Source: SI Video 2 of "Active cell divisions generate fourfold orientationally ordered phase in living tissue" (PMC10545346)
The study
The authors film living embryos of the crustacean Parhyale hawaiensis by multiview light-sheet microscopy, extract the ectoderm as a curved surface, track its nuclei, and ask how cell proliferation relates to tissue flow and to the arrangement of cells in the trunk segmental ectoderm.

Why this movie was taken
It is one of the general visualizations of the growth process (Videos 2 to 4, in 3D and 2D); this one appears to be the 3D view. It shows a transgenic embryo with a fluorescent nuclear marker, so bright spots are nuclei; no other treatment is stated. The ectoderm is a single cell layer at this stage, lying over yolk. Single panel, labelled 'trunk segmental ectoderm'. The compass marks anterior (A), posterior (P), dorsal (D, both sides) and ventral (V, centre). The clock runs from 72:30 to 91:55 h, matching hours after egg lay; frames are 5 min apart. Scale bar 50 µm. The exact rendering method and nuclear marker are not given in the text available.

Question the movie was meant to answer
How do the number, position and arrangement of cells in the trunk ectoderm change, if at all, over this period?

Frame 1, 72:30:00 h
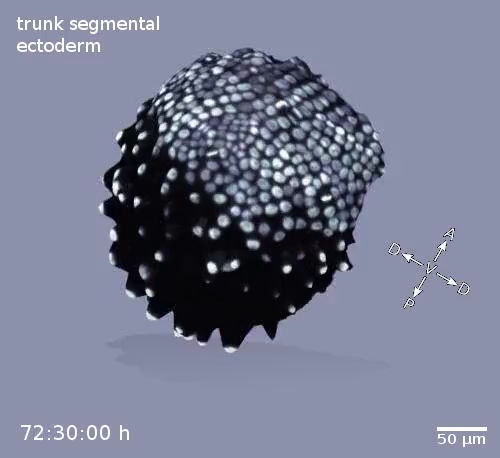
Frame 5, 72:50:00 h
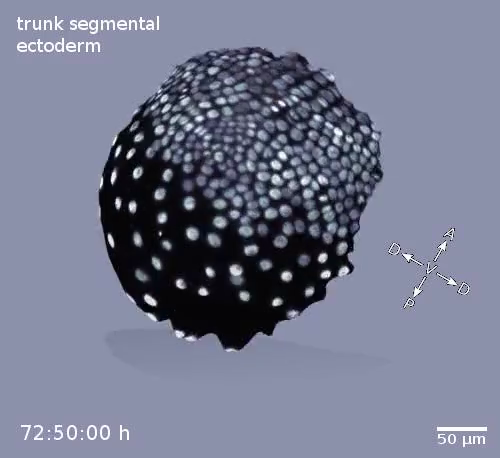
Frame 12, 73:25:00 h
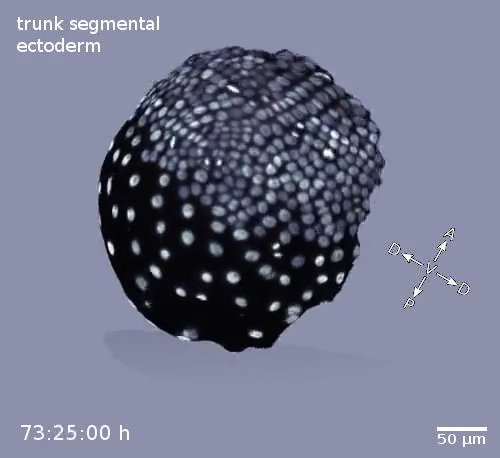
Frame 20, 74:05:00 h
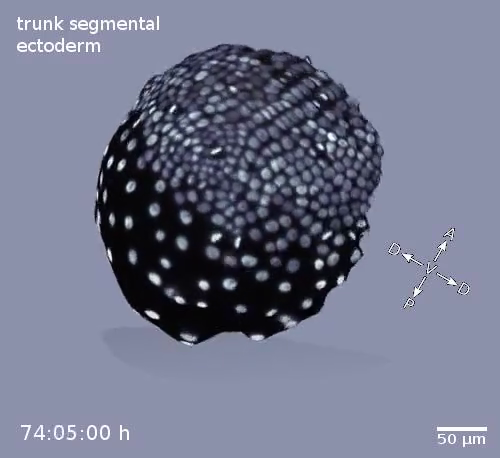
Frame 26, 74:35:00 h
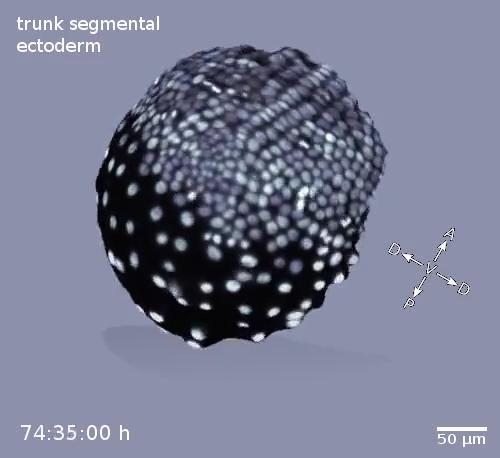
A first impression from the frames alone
Whorl-like patch of small nuclei behind the forming grid. The posterior ectoderm is not uniformly disordered. A patch of smaller, dimmer nuclei is bordered by larger, brighter ones, and its nuclei seem to lie on curved, partly concentric lines, clearest around 76:55-79:25. This could be an orientational defect that the grid must accommodate, or the trace of an earlier organised cell population near the posterior pole. It may end near the later opening, but I cannot track it there.

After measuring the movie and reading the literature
Small-nucleus patch is real; a whorl is unproven
In one filmed crustacean embryo a compact midline patch of smaller, closer-packed nuclei sits behind the forming cell grid, inside or beside the pool of unordered cells the authors already describe; a full whirl-shaped defect was not found, though a weaker partial rotation of the packing cannot be ruled out.

Limits first: this is one embryo. There was no second embryo, no lineage tracking and no footage before 72.5 h, so what the patch is, and why its nuclei are small, stays untested.

The patch itself is real. It lies near the midline behind the forming grid in the 3D movie and in the flattened SI Video 3. Its nuclei were smaller than those around it in 29 of 29 sampled frames to frame 85, and more closely spaced in 5 of 5 frames in the 3D view, which makes map stretching an unlikely cause. Only 2-3% of other centres were as extreme, although I chose the densest point. The dimness is an early feature only.

A full whorl was not found. Around the patch, the winding of nuclear long axes was nonzero in 1 of 14 frames from 49 to 90, while artificial whorls of moderate coherence were always detected. The tangential alignment comes mainly from the front and back, as bent left-right rows would give.

Three results go against a plain disordered pool. The fourfold packing direction wound positively in 9 of 14 frames from 49 to 90, against about a quarter of control centres, although never by the full turn of concentric rings. Net tangential alignment at frames 49-69 exceeded all seven controls in two of three rings. And at frames 1-24 the patch was somewhat more ordered than controls, 14% of which matched it; it then fell to the random level. The frames are close in time and not independent. A partial defect, or the remnant of an earlier organised group, is therefore open.

The patch does not clearly become the posterior opening. Points around the opening trace back mainly behind it, with errors of 5-19 px; the opening flickers and may be partly an extraction gap. Nor did a rough count of bright, possibly dividing nuclei show more division there: 5 of 832 against 42 of 3,493 in the grid.

The source paper says new rows are recruited from unorganised posterior ectoderm and draws that pool in Fig. 3a. The patch is visible without comment in Fig. 1c and SI Video 5, outside the analysed region; Fig. 5 does not show it. I judge it most likely to be the dense midline part of this pool. That is inference from position and appearance. What is left as new is small: a compact core within the pool, with a possible partial rotation of packing.

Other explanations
1. Orientational defect. Full whorl, about 3%: nuclear-axis winding nonzero in 1 of 14 frames; fourfold winding never +1. Partial fourfold defect (+1/4 to +1/2), about 15%: for, positive winding in 9 of 14 frames against 23-26% of controls, and net tangential alignment; against, correlated frames from one embryo, no order inside the patch, and bent rows around a disordered core can give partial winding.
2. Trace of an earlier organised population (midline or posterior lineage, old ingression site), about 15%, compatible with the best explanation. For: raised fourfold order at frames 1-24, though 14% of controls match it; midline position; advected seeds stay near the midline. Against: nothing labels lineage; not testable here.
3. Projection artefact, about 3% for size. For: conformal maps do not preserve area. Against: contrast is local and present in 3D in 5 of 5 frames. The early dimness could be depth or layer choice; not tested.
4. The patch becomes the posterior opening, about 10%. Against: the ring of points around the frame-188 hole traces back behind the patch, mean (225, 253) against (255, 195) at frame 22. For: the front of that ring reaches close to the patch at frame 1 (y 197-207), and flow error is 5.4 px median, 18.7 px at the 90th percentile. The hole opens and closes with hard edges, so may be partly a surface-extraction gap.
5. Local fast division. Against: fewer bright nuclei in the patch (5 of 832 against 42 of 3,493); crude proxy.

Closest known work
PMC10545346 (source, opened) is nearest: same embryo, with the unorganised posterior pool named and drawn. Left over: a compact small-nucleus core within or beside it, with possible partial fourfold winding. PMC5929908 (opened at keyword passages): Parhyale light-sheet lineages, anterior-to-posterior segment maturation and mitotic waves; no such patch in the passages read. PMC3572164 (opened at keyword passages): names a posterior-ectoderm precursor; no link to this patch. PMC6969478 (not opened, abstract): posterior growth zone of another crustacean; related only by topic.

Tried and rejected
A threshold segmentation split large hollow nuclei; replaced. Circular order of positions was too weak a test. A backward flow run gave no output and was rerun. Ending at the opening was tested and not supported. Faster division in the patch was tested by a crude proxy and not supported. My first report called the whorl 'not supported' without controls for fourfold winding; those controls softened it to 'cannot tell'. Searches found no closer paper.

